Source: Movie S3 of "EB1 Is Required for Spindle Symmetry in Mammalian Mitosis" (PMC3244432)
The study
The authors microinject monoclonal antibodies against the microtubule plus-end protein EB1, or against its binding partner APC (adenomatous polyposis coli protein), into living NRK-52E cells (normal rat kidney epithelium, which stay fairly flat during division). They then follow each cell by time-lapse to test what these proteins do in mitosis. An unrelated mouse IgG (4 U) is the control.

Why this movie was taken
It is the example for ALI 12–28, an antibody that recognises the N-terminus of APC. A cell in prophase, before nuclear envelope breakdown, was injected with antibody mixed with fluorescent dextran, and filming began immediately afterwards. The images are phase contrast, greyscale, one panel, with no fluorescent marker shown. One frame every 30 s for up to 2 h; 240 frames. No clock or scale bar is visible in the first and last frames.

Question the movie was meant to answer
How does a cell injected with this APC antibody behave after injection, in its chromosomes, its shape and surface, and its timing, compared with control-injected cells?

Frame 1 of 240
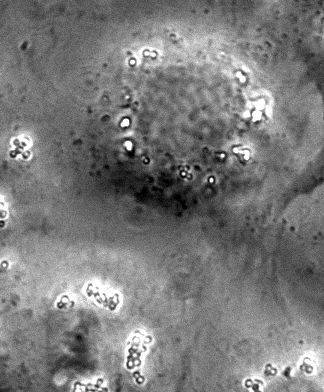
This NRK-52E kidney epithelial cell is in prophase: its chromatin is condensing inside a nucleus that still seems closed. The large round nuclear area has a coarse mottled texture, as expected of partly condensed chromosomes, while refractile droplets (probably lipid) and dark granules ring it without entering, so the envelope is probably still a barrier. Granular, phase-dense cytoplasm is gathered on one side of the nucleus, perhaps organelles collected near the centrosomes, though phase contrast cannot show these or the microtubules. The cell is still spread among its neighbours, with no obvious rounding or blebbing.

Normally, the envelope breaks down next, and microtubules capture the kinetochores and align the chromosomes at the spindle equator. Once all are attached, the spindle checkpoint is satisfied, sister chromatids separate, and an actomyosin ring divides a cortex that has stayed smooth until then. EB1 tracks growing microtubule plus ends and binds the C-terminus of APC, which also associates with microtubules and the actin cortex. The injected antibody binds APC's N-terminus, a region involved in self-association and partner binding, so it may disturb either role. Chromosome alignment, time to anaphase and cortical behaviour are therefore the readouts, but judging them against normal needs the control IgG cells, which are not shown here.

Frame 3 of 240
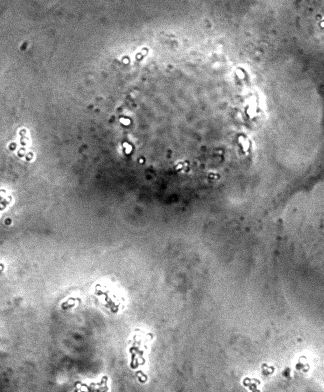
The cell is still in late prophase, or just at its end, one minute after filming began. Its lipid-like droplets still ring the chromatin rather than mixing into it, so there is no clear sign yet that the nuclear envelope has opened. The droplets do shift and regroup within the ring, and a few small granules on the organelle-rich side now sit slightly closer to the chromatin. Motors on microtubules could be carrying them, or the envelope there could be starting to yield, but droplets in neighbouring uninjected-looking cells rearrange just as much, so ordinary organelle movement is enough to explain it.

The chromatin mottling looks a little finer and fainter, but a small focus change could do the same, so it is not evidence of further condensation. The cell remains spread and its surface is not blebbing: the antibody has caused no visible acute change in shape so far.

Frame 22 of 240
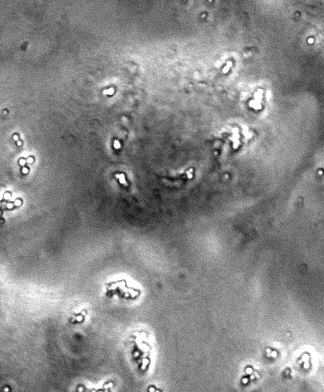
The cell has probably broken down its nuclear envelope and entered prometaphase, at some point in these nine and a half minutes. The mottled nuclear area loses its distinct round outline between about 4 and 8 minutes, and darker, finely granular material now extends through its organelle-rich half. That fits nucleoplasm mixing with cytoplasm once lamins disassemble, but a focus shift could soften the same texture, so the exact moment cannot be fixed. The large droplets stay peripheral, though their ring becomes looser and more irregular. Since a forming spindle and chromosomes can also exclude them, this does not show an intact envelope.

No metaphase plate can be made out. A short, dark-edged rod beside the lower droplets could be an outlying chromosome, but its pale interior suits an elongated organelle equally well. The cell stays fairly flat and shows no clear blebbing. Lack of alignment this early is not yet evidence of an antibody effect.

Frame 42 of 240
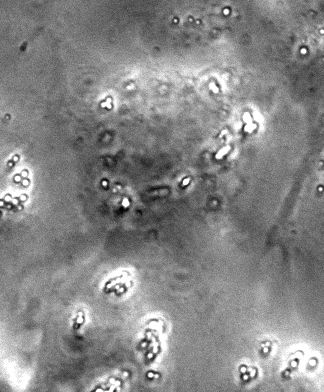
The cell is most likely still in prometaphase about 20 minutes into filming: the chromatin region remains a diffuse dark zone, denser toward its organelle-rich half, and neither a compact metaphase plate nor separating chromosome masses can be made out. Its droplets stay peripheral, which suggests that a spindle and chromosomes fill the centre. Those on both flanks shift toward the organelle-rich side, but droplets in the left-hand neighbour move about as far in the same direction, so this side of the monolayer is probably sliding as a sheet and carrying the cell with it. The splitting of several droplets into smaller groups is the part that needs transport or flow inside the cell.

The rod near the droplets persists and now shows two dark parallel edges. Paired sister chromatids of an unaligned chromosome could look like this, but so could an organelle.

The cell remains spread and does not bleb. A nearby cell margin sharpens and bears short projections, perhaps retraction fibres, but its owner is unclear. Roughly ten minutes after probable envelope breakdown, missing alignment is not yet clearly a delay.

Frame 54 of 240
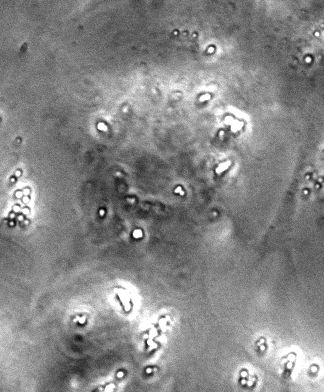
The cell still appears to be in prometaphase at about 26 minutes: no compact plate forms and no chromosome masses separate. Its diffuse dark chromatin region only becomes patchier toward the organelle-rich side, which might reflect chromosomes gathering there but could equally be overlying cytoplasm or focus.

The clearest activity is organelle rearrangement. Dark bodies on one flank end up beside the rod, which shortens, tilts and then becomes an irregular, beaded chain. A condensed chromosome should not reshape so freely, so my earlier suggestion of paired chromatids is now less likely than an organelle or vesicle cluster. The reshaping suggests microtubule motors or cytoplasmic flow, but most of the common shift toward the organelle-rich side does not: droplets in the left-hand neighbour and in the cell below move the same way, the left-hand ones about as far, so the monolayer is moving as a sheet here.

The nearby margin with fibre-like projections fades, giving no support for progressive rounding, and no blebs appear. Alignment may be slow, but without a visible plate or the control, delay remains unproven.

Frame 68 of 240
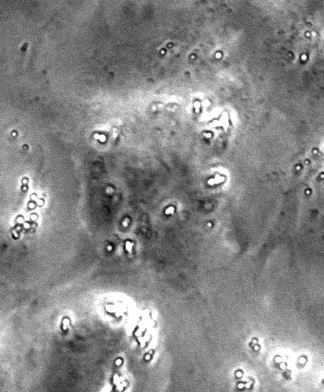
The cell probably starts to draw in and thicken, as a mitotic cell does when its actomyosin cortex tenses and adhesions loosen. From about 30 minutes its organelle-rich half darkens, and one flank gains a straight, pale-rimmed margin that persists to 33.5 minutes, while droplets on the opposite flank move inward. The change is modest and the cell is far from round. The cell below also darkens and gains a clearer border, so focus or monolayer movement may contribute.

The beaded chain breaks up within about three minutes into separate granules and droplets that keep rearranging, which strengthens its reading as an organelle cluster rather than a chromosome.

Irregular dark patches in the centre could be unaligned chromosomes, but they change from frame to frame and form no clear plate. No chromatin masses separate and no blebs appear. Roughly 25 minutes after probable envelope breakdown, anaphase onset might be running late, but only the control could show that.

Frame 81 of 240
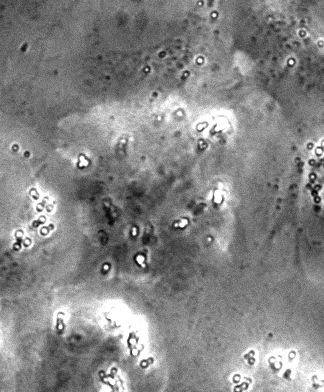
The cell does not continue to round up: the straight, pale-rimmed flank fades by about 37 minutes, so my suggestion that it was drawing in now looks doubtful. Small pale lobes instead appear near its far margin, opposite the organelle-rich side. One is visible by 36 minutes and enlarges slowly, and another projects beside the droplets by 40 minutes. They could be thin lamellae or early blebs, where cortical tension pushes cytoplasm past a weak patch of cortex, but the enlarging lobe may belong to a neighbour, and its slow growth over minutes favours a lamella.

Phase-dense clumps sharpen around the chromatin region and persist for several minutes. Scattered chromosomes are possible, but the clumps keep changing shape beside moving droplets, so organelle clusters remain at least as likely. A faint oblique dark band also emerges centrally, perhaps chromosomes partly gathering, though it is too diffuse to call a metaphase plate. No chromatin masses separate, consistent with continued prometaphase roughly half an hour after probable envelope breakdown.

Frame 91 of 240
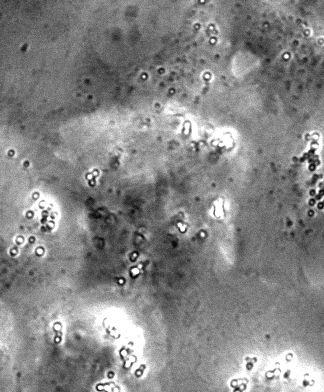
The cell probably remains in prometaphase at 45 minutes, with no progress toward a metaphase plate. Its faint central band does not consolidate: it breaks into short, dark, finger-like streaks, clearest at about 43.5 to 44 minutes, which then blur again. They could be the arms of poorly aligned chromosomes, since they lack the bright cores of the droplets, but they are too brief and low in contrast to be sure. No chromatin masses separate. If the envelope did open by about 9 minutes, the checkpoint may still be holding anaphase back, though the control is needed to call this a delay.

Droplets keep splitting and regrouping around the chromatin region, so organelle transport or cytoplasmic flow continues. The lobe beyond the far margin widens, mostly within the first minute, then stays angular, and the one beside the droplets lengthens into a wedge. These shapes suit thin lamellae, perhaps a neighbour's, better than rounded, pressure-driven blebs.

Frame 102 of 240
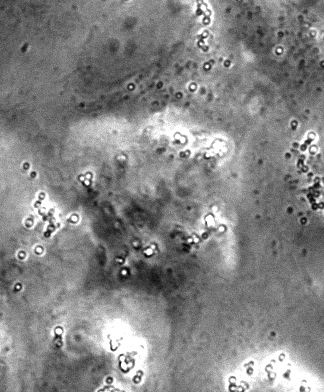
The cell probably remains in prometaphase at 50.5 minutes, its chromosomes condensed but not gathered into a plate. Soft, dark clumps persist through the centre in an uneven oblique zone, with a broad mass toward the organelle-rich side and smaller lobes beyond it. They lack the bright cores of the droplets and last several minutes, so unaligned chromosomes are now somewhat more plausible, though their outlines keep changing and overlying cytoplasm is not excluded. No chromatin masses separate. A checkpoint kept active by poorly attached kinetochores would explain this, but attachment is not visible here.

An elongated dark body on one flank becomes more distinct by about 48.5 minutes, then blurs, so it may be an organelle cluster. Beside the wedge, a compact droplet cluster loosens and links with a neighbouring group, showing continued transport.

The pale lobe beyond the far margin shrinks steadily to a small spot. This suits a retracting lamella or a closing gap between neighbours, and the injected cell still shows no clear blebbing.

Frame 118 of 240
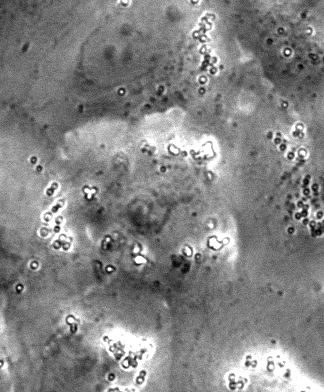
The cell shows no anaphase by 58.5 minutes, but its chromosomes are probably gathering into a loose metaphase plate. One dark clump stands out from the diffuse material by about 52 minutes and grows denser by 56 to 57 minutes. With fainter patches on either side it forms an uneven band between two and three times as long as it is wide, rising obliquely across the cell's middle. Kinetochores held between two poles would collect chromosomes in such a band, but its thick, ragged outline falls short of a tight plate. At 58.5 minutes its centre opens into a rounded, ring-like texture beside a curved line, perhaps chromosome arms arranged around the spindle. A neighbour's nuclear outline sharpens during the interval, so focus contributes to this detail.

Short dark bodies collect beside droplets on one flank from about 54.5 minutes. Outlying chromosomes are possible, though similar rods elsewhere have repeatedly reshaped like organelles.

The cell's far margin becomes more scalloped, with two broad lobes that keep their shape for minutes, and a pale arc persists on one flank. This suggests local edge remodelling or shallow protrusions without vigorous blebbing. The lobe beyond that margin re-expands, so it was not simply a gap closing.

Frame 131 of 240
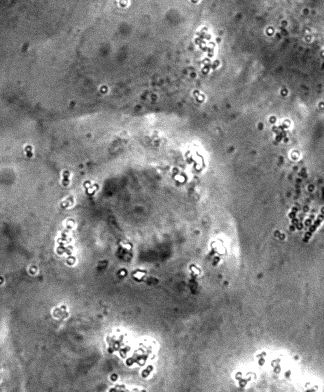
The cell enters anaphase at about 60 minutes, so its spindle checkpoint has been satisfied or bypassed. At 59.5 to 60.5 minutes its chromatin spreads into a broad field of short, finger-like streaks, as expected of chromosome arms trailing behind kinetochores. By about 61 minutes two dark masses stand on opposite sides of a paler zone, and they nearly double their spacing by 65 minutes. This sustained separation suits sister chromatids drawn poleward by shortening kinetochore fibres and spindle elongation. The masses part across the oblique band, which supports reading that band as a loosely congressed plate rather than overlying cytoplasm.

The masses are unequal: one is compact, the other broad and diffuse. In the study's control IgG cell, by comparison, the separating masses are two matching crescents. A faint spot and a thin strand between them here could be lagging chromatin or organelles.

Anaphase comes some 50 to 55 minutes after probable envelope breakdown, against roughly 42 minutes in that control cell. The difference is modest, the start is blurred in both, and each is a single cell. The scalloped far margin smooths, and neither a furrow nor clear blebs are visible yet.

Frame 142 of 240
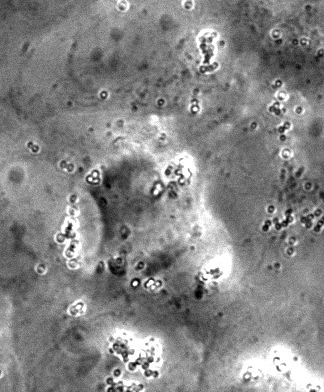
The cell has begun cytokinesis: its equatorial cortex is drawing inward between the two chromatin masses, probably as RhoA-driven actomyosin contracts. One flank becomes notched by about 67 minutes. The opposite flank gains a faint indentation from about 68 minutes, which deepens into a smooth, pale-rimmed curve by 70.5 minutes. Paired ingression at this position makes neighbour movement alone an unlikely cause and supports the anaphase reading. The furrow starts roughly six minutes after separation became visible, so the signalling from spindle to cortex still works after injection.

The masses move only slightly farther apart. The compact one becomes streakier, with short fingers facing the midzone that could be trailing chromosome arms, while the other stays broad and diffuse. The strand between them becomes a beaded chain and then breaks up, so it was more likely organelles than lagging chromatin.

The cell's poles bulge broadly, but no rapid, rounded blebs appear.

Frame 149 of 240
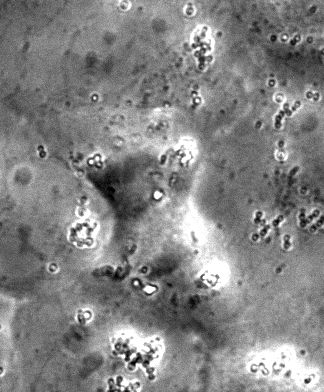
The cell's contractile ring keeps closing: between 70.5 and 74 minutes both flanks move steadily inward, narrowing the waist by about a fifth. The left-hand neighbour's pale, rounded edge follows one flank into the furrow and its droplets regroup, so that neighbour probably fills the space given up, though it could also be pushing. The opposite flank sharpens from a shallow curve to an angled notch with a brighter halo, as expected of a thickening, steeper edge. Ingression on both sides suggests that furrow assembly and contraction are still working after injection.

The chromatin masses do not separate further, so poleward movement is probably over. The broad, dark region becomes wedge-shaped along the furrowing flank, which may be compressed cytoplasm as much as chromatin; no reformed nuclear outline is visible yet. Beside the compact mass, dark granules link into a curved chain that keeps bending and shifting, again suiting organelles better than stray chromosomes. The poles still show no clear blebs.

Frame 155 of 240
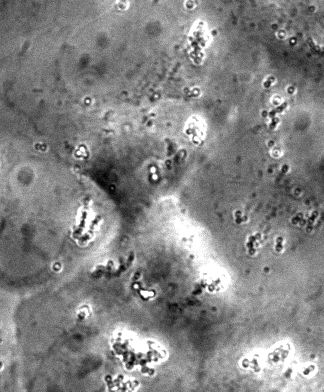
The cell is nearing the end of furrowing, and its two daughters are becoming separate compartments. Ingression is now lopsided: the right-hand flank keeps cutting inward, while the side against the rounded left-hand neighbour advances little. By about 76 minutes the lower daughter has a pale, domed edge facing the dark upper daughter, probably new cortex and membrane raised by the contractile ring. The remaining connection seems to be a dark neck squeezed beside that neighbour. One-sided closure is common in attached epithelia, where adhesion and neighbours resist the ring unevenly, so it is not evidence of an antibody effect.

The lower daughter's furrowed flank changes from concave to gently convex, as expected if cytoplasm is pushed poleward while the waist closes. Its far pole may also begin to bleb: the narrow dark tail there is replaced at 76 minutes by faint, rounded, phase-dark lobes that change again in the next frame. Such quick rounding suits small pressure-driven blebs, though contrast is low. Its compact chromatin becomes a softer, mottled, rounder patch, perhaps starting to decondense, but focus could contribute and no nuclear outline is visible. Abscission cannot be judged: a thin bridge could remain.

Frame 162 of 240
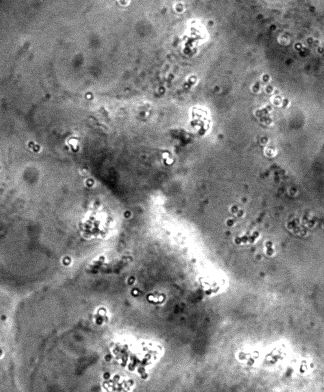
The daughters are now joined by at most a narrow bridge. Between 77 and 80.5 minutes the dark neck beside the left-hand neighbour thins and fades, and the lower daughter's broad domed edge tapers to a small bright tip pointing at the upper daughter. A fully constricted ring leaving a midbody bridge would look like this, but the tip could be the phase halo of a steep edge, so abscission remains unproven.

The lower daughter probably blebs a little at its far pole. Blunt, phase-dark lobes there change every half minute or so: one broad lobe at 77.5 minutes, two rounded ones at 78, a narrow tail at 79 and a broad lobe again at 80. Polar cortex that is weaker than the contracting equator would let cytoplasm push out this way, and small polar blebs also occur in other dividing cells, so this is not in itself an antibody effect. The upper daughter shows none.

The left-hand neighbour probably spreads into the cleft: its rounded, haloed edge softens and one of its droplets moves steadily toward the former neck. In the upper daughter, dark bodies briefly line up as a straight rod at about 79 minutes, then cluster toward a large droplet group, suggesting transport along interphase-like microtubules. Its darkest flank lightens slightly, perhaps as it begins to flatten. Neither daughter shows a clear nuclear outline.

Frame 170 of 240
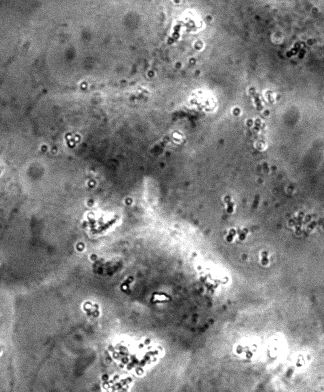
The daughters are respreading, as cells do after division when cortical tension falls and adhesion to the substrate is rebuilt. Between 80.5 and 84.5 minutes the upper daughter's darkest flank, sharply bordered at first, steadily lightens and merges with the surrounding layer, and the lower daughter's bright, steep furrowed slope dims and broadens. Both changes fit cells becoming thinner and flatter. The lower daughter's far pole still carries a couple of small, rounded dark lobes at about 81.5 minutes, which give way to a plain tapered tail by 83.5 minutes, so its probable blebbing is short-lived. The dark zone there then pales into scattered granules.

The lower daughter's bright tip lengthens toward the upper daughter until about 83 minutes, then becomes a broader, paler column with two edges. It could be a stretched bridge or a small lamella entering the cleft; no distinct midbody is visible, so abscission remains open.

In the upper daughter, dark granules appear from about 82 minutes and gather in a loose line beside a bright droplet, consistent with continuing organelle transport. No nuclear outline is clear yet in either daughter.

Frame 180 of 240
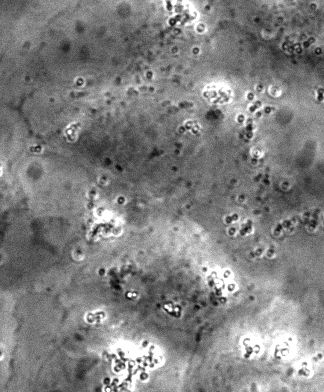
The daughters keep flattening and the cleft between them closes over, consistent with rebuilt adhesion and lower cortical tension. Between 84.5 and about 87 minutes, the pale column pointing at the upper daughter fades. The lower daughter's bright slope then spreads into a low, diffuse band, and the upper daughter's dark zone evens out. The column's disappearance without leaving a dense midbody favours a thin lamella or edge halo over a stretched bridge. A bridge could still be hidden beneath the flattened edges, so abscission remains unproven.

Each daughter's single bright body resolves into several droplets, first in the upper daughter and later in the lower. Droplets stacked in a thick cell may be spreading into one plane, though transport or focus could also separate them. The upper daughter's dark clump splits, one part staying beside the large droplet group while the other briefly stretches into a streak, again behaving like organelles rather than stray chromatin.

The lower daughter's centre stays mottled. Neither daughter shows a clear nuclear outline or blebs.

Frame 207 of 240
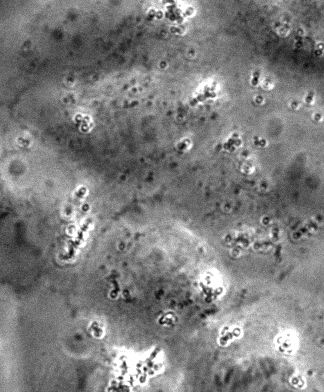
The daughters have mostly finished respreading and are reorganising their interiors as interphase cells do. In the lower daughter, dark granules beside the left-hand neighbour spread from a clump into a loose, upright chain by about 96 minutes, then regroup. Others gather between its droplet groups, leaving organelles in a partial arc around a paler, mottled centre. A reforming nucleus could exclude them this way, with microtubule motors collecting them around it, but there is still no closed nuclear outline or distinct nucleolus.

A faint, jagged dark line crosses the former cleft from about 98 minutes, perhaps a new junction between the daughters. Abscission still cannot be judged, and neither daughter blebs. The left-hand neighbour's droplets stretch into a column along the lower daughter's side by 94 minutes and stay there, suggesting that it has settled into the space given up.

By 103 minutes, a neighbour at the lower right shows coarse, finger-like dark streaks, possibly condensing chromosomes, though focus may have revealed them.

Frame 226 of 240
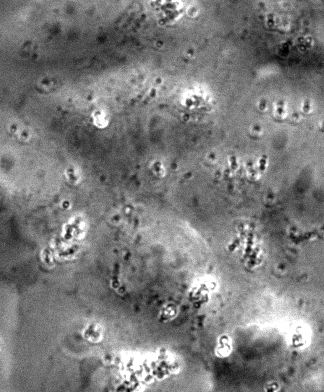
The two daughters stay spread and keep organising as interphase cells. The lower one's granule chain and droplets still partly enclose a mottled centre, where a few blurred dark patches persist beneath a pale arc. The upper one shows soft, elongated dark patches in its middle. Nucleoli reforming in new nuclei could look like this, but neither daughter has a closed nuclear outline. The jagged line across the former cleft is no longer distinct after about 106 minutes, which weakens my reading of it as a junction. Neither daughter blebs.

The lower-right neighbour is probably dividing. Its streaks gather by 104.5 to 106 minutes into a dark, comb-like band beneath a brightening edge, then become a dense dark mass with a steep, haloed border by 112.5 minutes. Chromatids moving poleward with trailing arms, followed by cell thickening, would explain this order, though no second chromatin mass is visible in the field. Simple retraction and rounding remains possible. With its injection status and mitotic start unknown, this cell cannot serve as a timing control.

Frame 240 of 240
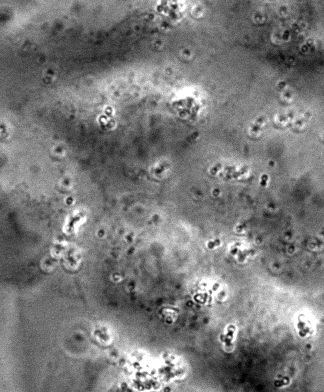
The two daughters stay spread and show no sign of re-entering mitosis or fusing, so the division appears stable to the end at 119.5 minutes, although a thin hidden bridge cannot be excluded. In the lower daughter, the upright granule chain disperses, and one droplet leaves the large group by about 115 minutes, then returns by 118.5 minutes. Such reversal over minutes suggests opposing motors on interphase microtubules rather than one-way flow. Soft dark patches persist in the upper daughter's middle, as nucleoli would, but neither nucleus has a clear outline.

The lower-right neighbour's steep, haloed edge softens from about 116 minutes and its dark mass becomes diffuse, probably as it flattens again. That fits respreading after division, but also recovery from simple retraction.

Overall, this injected cell gathered its chromosomes only into a loose band, separated its chromatin at about 61 minutes into unequal-looking masses, and divided, with at most a few small, brief blebs at one pole late in cytokinesis. Its prometaphase ran somewhat longer than the study's control IgG cell, but one cell of each cannot tie that to APC inhibition.

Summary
In mitosis, microtubules capture and align chromosomes, the spindle checkpoint delays anaphase until kinetochores attach, and an actomyosin ring then divides the cell. EB1 and APC act at microtubule ends and the cortex.

This injected NRK-52E cell starts in prophase (0 min), with mottled, condensing chromatin inside a nucleus that excludes droplets. The envelope probably breaks down between about 4 and 9 min, though focus blurs the moment. For some 50 min the chromatin stays a diffuse, shifting dark zone while organelles regroup around it and much of the surrounding monolayer slides, carrying the cell along. It gathers into a loose, oblique band by about 53 to 58 min. Streaks appear at about 60 min, and from 61 min two dark masses separate across the band, most likely as anaphase. Their spacing roughly doubles and levels off by about 68 min. The cortex furrows from about 67 min, and by 80.5 min the daughters share at most a narrow bridge. Between about 76 and 82 min the lower daughter's far pole forms a few small, quickly changing dark lobes, probably blebs. Both daughters then respread and the cleft closes by about 90 min. They remain flat and separate in appearance to 119.5 min, with nuclei probably reforming but no clear nuclear outline. Completed abscission is not demonstrated.

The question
The movie answers partly. After injection this cell still separates chromatin (frames 122–138), furrows (frames 135–162) and respreads (frames 162–180), so the antibody did not block division here. Congression looks loose: only a ragged oblique band forms before anaphase (frames 107–118), and the separating masses look unequal. In the control IgG (4 U) cell the masses part as two matching crescents. Anaphase comes about 50 to 55 min after probable envelope breakdown, against roughly 42 min in that control, a modest difference between single cells whose start is hard to date. The pale lobes and scallops of the far margin (frames 81–138) are persistent and suit lamellae or neighbours better than blebs; static pale lobes also occur in the control. The small, changing lobes at one pole (frames 153–164) are probably blebs, but far fewer and later than the vigorous blebbing in the study's cell injected with another APC antibody (C-APC 9.9). With one cell and no chromosome marker, neither loose alignment, timing nor blebs can be firmly attributed to APC inhibition.

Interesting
1. The separating chromatin masses look unequal, one compact and one broad (frames 125–142), unlike the matching crescents of the control cell. This could mean missegregation after loose alignment, or simply a tilted spindle with overlying cytoplasm. Confidence in the unequal look is moderate, in missegregation low. Injecting H2B-GFP cells, imaging in three dimensions and counting kinetochores in the daughters would test it.

2. The furrow closes mainly from one flank, which travels about twice as far as the other, while the left-hand neighbour follows that other side inward and probably fills the vacated space (frames 142–162). Neighbour adhesion may anchor one side of the ring. Confidence in the asymmetry is moderate, in its cause low. Labelled myosin and E-cadherin, compared in isolated and crowded control- and antibody-injected cells, would separate these causes.

3. Small phase-dark lobes come and go within about a minute at one pole only, late in cytokinesis (frames 153–164). The polar cortex may be locally weak, either as in ordinary cytokinesis or because APC's link to the cortex is disturbed. Confidence in the changing shapes is moderate, in blebbing low to moderate, in any antibody effect low. A membrane marker with labelled actin, imaged every few seconds in control- and antibody-injected cells, would decide.

